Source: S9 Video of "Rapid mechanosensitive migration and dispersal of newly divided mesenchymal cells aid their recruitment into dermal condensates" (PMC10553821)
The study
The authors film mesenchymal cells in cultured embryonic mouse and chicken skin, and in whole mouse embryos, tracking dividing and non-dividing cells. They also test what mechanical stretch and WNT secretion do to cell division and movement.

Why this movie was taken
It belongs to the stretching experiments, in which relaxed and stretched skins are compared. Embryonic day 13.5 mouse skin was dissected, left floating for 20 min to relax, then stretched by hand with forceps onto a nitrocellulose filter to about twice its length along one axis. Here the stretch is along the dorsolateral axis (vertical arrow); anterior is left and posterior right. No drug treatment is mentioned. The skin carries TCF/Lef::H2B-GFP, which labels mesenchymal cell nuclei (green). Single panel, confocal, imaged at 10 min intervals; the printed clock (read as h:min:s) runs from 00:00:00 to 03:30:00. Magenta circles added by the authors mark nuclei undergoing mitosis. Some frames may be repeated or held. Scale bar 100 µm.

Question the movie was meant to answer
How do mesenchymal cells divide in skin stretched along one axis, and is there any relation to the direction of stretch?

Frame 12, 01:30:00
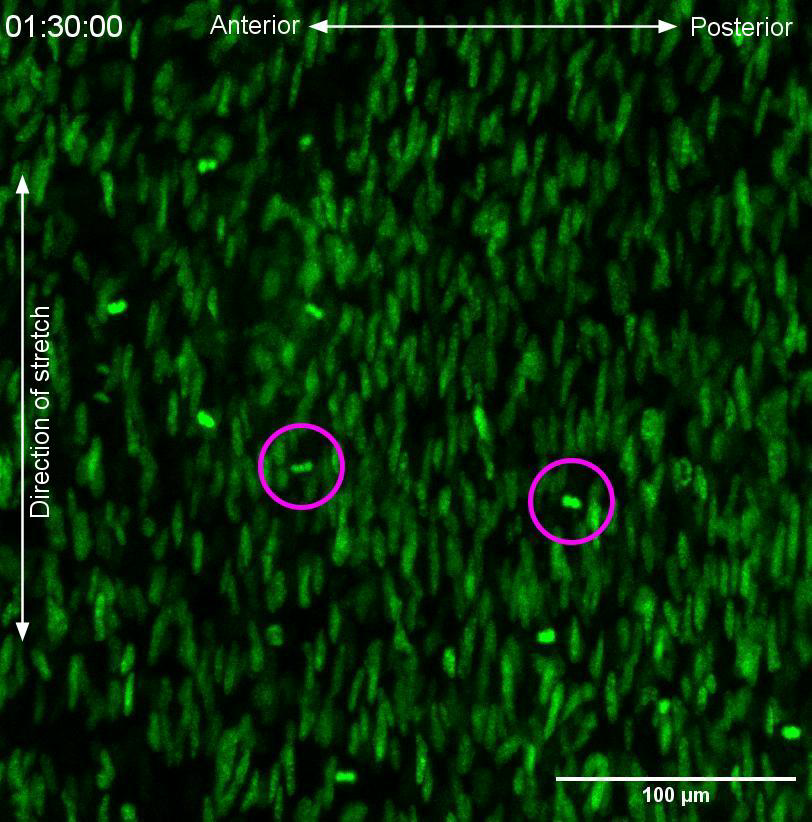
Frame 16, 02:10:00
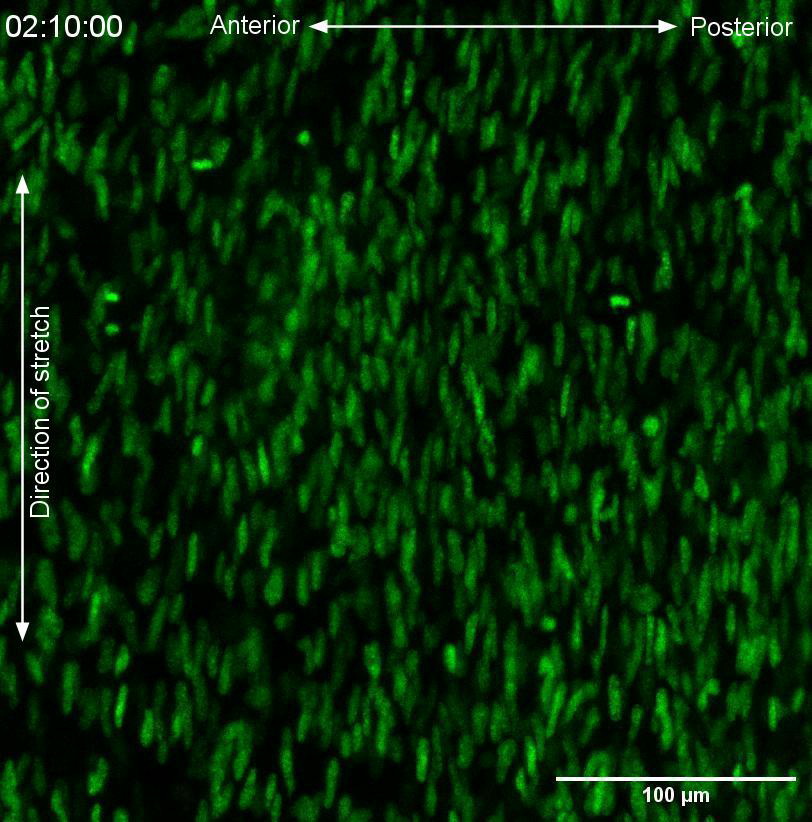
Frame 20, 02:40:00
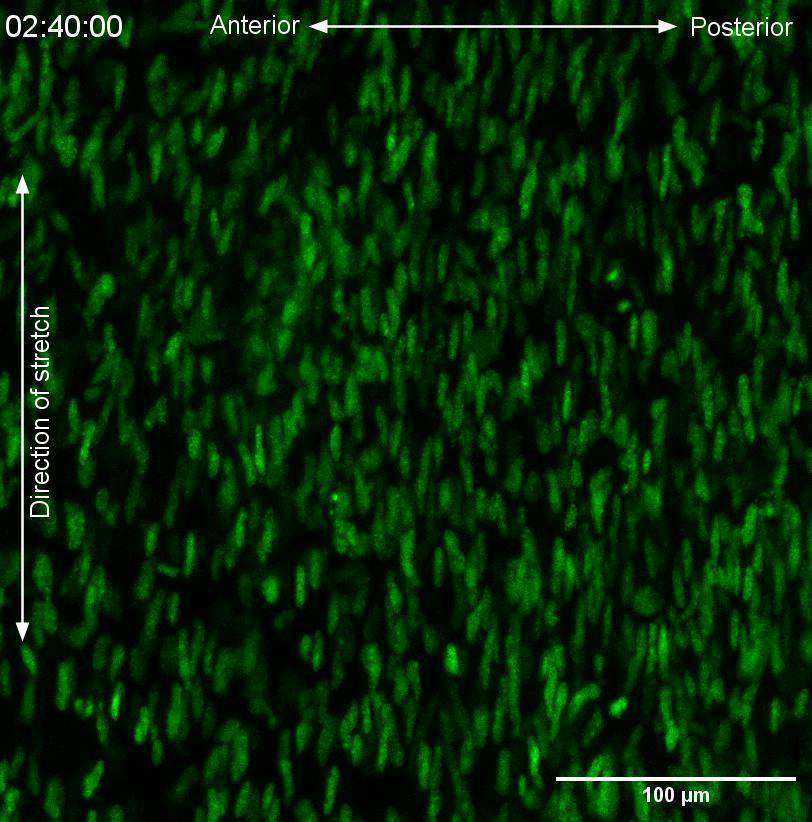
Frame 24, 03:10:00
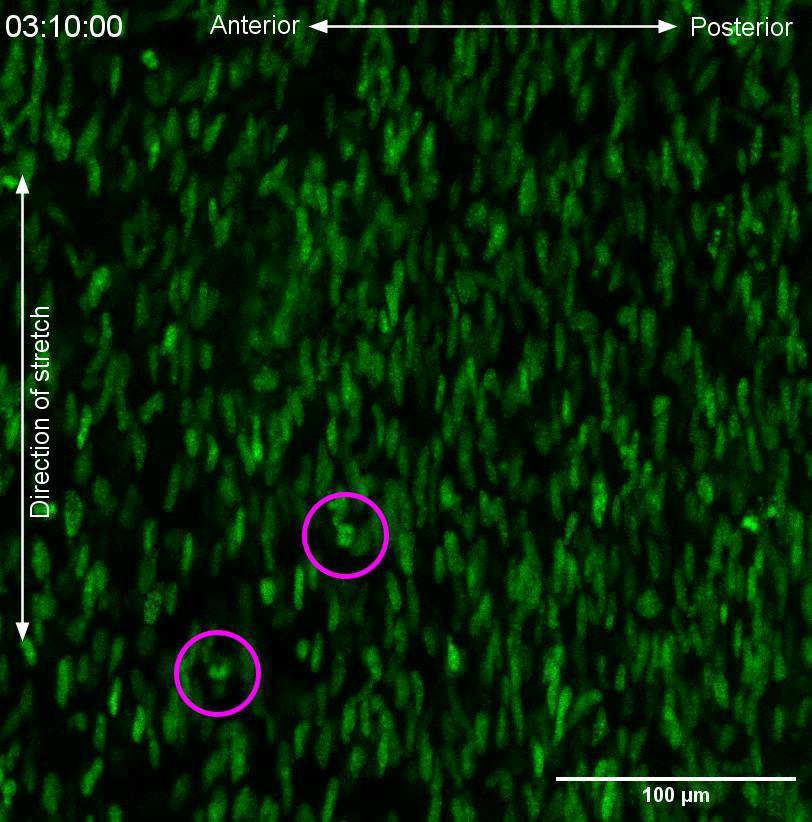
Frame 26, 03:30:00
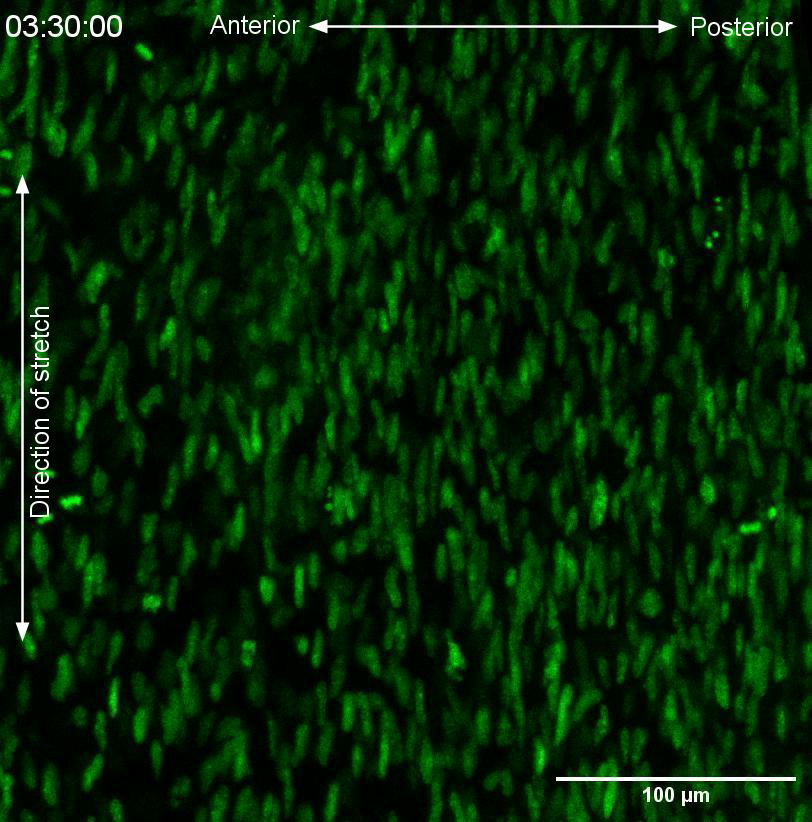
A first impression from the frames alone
Two cells enter mitosis next to freshly fragmented neighbours. Small chromatin dots, as from a dying nucleus, are present at both sites by about 02:40. An ordinary-looking nucleus roughly 10-15 µm from each then condenses. The central one has a transverse bar at 03:00 and divides by 03:20; the posterior one is a clump at 03:10 and a transverse plate by 03:20-03:30. In other tissues dying cells can stimulate neighbours to divide, through released signals or by freeing space. A similar local trigger here is only a guess. Few mitoses are present at this stage, so two adjacencies are notable, but nuclei are dense and chance is a strong alternative. The dots could also be debris shed by the same mitotic cell.

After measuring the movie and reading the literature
Two dividing cells beside dying ones, probably chance
In one stretched embryonic mouse skin, two of three freshly broken-up nuclei had a cell about 12 µm away enter division within the hour, but divisions are frequent there and one of the two cells was already brightening before debris appeared, so chance proximity is the best reading.

No test of cause could be run here: the movie has no death or membrane marker, and no replicate stretched skin is supplied. What follows is proximity and timing only.

The reader's description is largely right. In laterally stretched E13.5 skin, a small nucleus near the centre breaks into dots by 2:20. Its larger neighbour forms a transverse bar at 3:00 and has separated daughters at 3:20. In the posterior half a bright round blob appears at 2:30 with finer dots at 2:40; the adjacent nucleus is a clump at 3:10 and a plate by 3:20. Distances are 12.4 and 11.9 µm. Dots persist and stay apart from the plates. Death is inferred from morphology.

Three details change the weight. Divisions are not rare: about 10 of the 26 I curated fall in the last 40 minutes. The posterior nucleus was brightening at 2:20, when the blob site was still dark, although its baseline is noisy; the central one showed no such early rise. And a third, unmentioned site fragments from 3:00; its nearest division, 19.6 µm away, is already at the bar stage then. So the count is 2 of 3 sites.

How surprising is that? About four nuclei lie within 15 µm of any point, and 4-5% of random nuclei have a curated mitosis that close in the next 10-70 minutes. Two of three gives a nominal 0.007, which speaks against chance. I do not treat it as a test: sites, distance and window were chosen after the pair was noticed, mitoses are undercounted, and the automatic fragment search failed. In S7, 0 of 2 usable sites had a later nearby division in the frames viewed, making 2 of 5 overall. The paper analysed mitoses on z-projections, so neighbours may lie at different depths.

Timing also argues against a trigger. In the nearest case I opened, zebrafish epidermis, apoptotic bodies carrying Wnt8a drive neighbours to divide, with the rise reported at 20 hours (PMC6400930). Here condensation follows in 40-60 minutes, so by inference these cells were already in G2. Only a faster G2-to-M step remains open.

The source text, Fig 4, S4 Fig and review documents contain no such analysis; S5 and S6 Figs were known to me by caption only. I commit to chance proximity (about 80%), with a shared local cause next. A real test would map every fragmentation and mitosis in 3D across several stretched and relaxed skins, with a caspase reporter and pre-specified distance and delay.

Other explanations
(a) A dying cell hastens G2-to-M in a primed neighbour through signal or local stretch (about 6%). For: 2 of 3 sites with similar distance and a 40-60 min interval; no prior rise at the central site. Against: prior brightening at the posterior site; 0 of 1 at the third site and 0 of 2 in S7. Cause untested.
(b) Shared local cause, such as a strained, damaged or highly cycling patch raising both death and division (about 8%). For: two other mitoses lie about 21 µm from the central site, 40 and 80 min before fragmentation. Not tested.
(c) Dots shed by the mitotic cell itself (about 3%). For: a satellite dot appears beside an abnormal mitotic mass near (485,436) at 0:40-1:00, so this may occur elsewhere. Against: here the dots precede the plates by 40 min and stay apart.
(d) Engulfed or nuclear-lobe debris rather than a fresh death (about 3%). The posterior blob appears at the tip of a hooked nucleus that persists, so the identity of the dead cell is uncertain.
(e) Display, splice or focus artefact: unlikely for the dots, which persist 6 or more distinct frames; overall signal falls about 30% but comparisons are normalised per frame.

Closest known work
PMC6400930 (Nat Commun 2019; passages opened): in zebrafish epidermis dying stem cells release Wnt8a apoptotic bodies that neighbours engulf, raising TCF reporter signal and division. Same: fragments beside a cell that divides, WNT-reporter setting. Different: epithelium, induced death, caspase and WNT tests, and a rise in DNA synthesis or mitosis reported at 20 h after metronidazole removal rather than 40-60 min after fragmentation. What is left as new: only an unproved 2-of-3 adjacency in one stretched mouse dermis. Abstract only: PMC10530101 (stretch promotes mitosis through Piezo1 and ERK) and PMC5406388 (dying cells release inosine that stimulates proliferation of cultured cells). Searches in checks gave no direct match.

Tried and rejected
An automatic search for fragment clusters failed its positive control: its top hits were mitoses and textured nuclei rather than the known fragment sites. It is not used, so fragment sites are counted by eye and may be incomplete. A first mitosis detector crashed and was rerun; the 26-mitosis list was then curated by eye, some positions read from crops, and is probably an undercount. Random positions used detected nuclei with a 4 µm self-exclusion. No 3D, caspase or ablation test could be run.

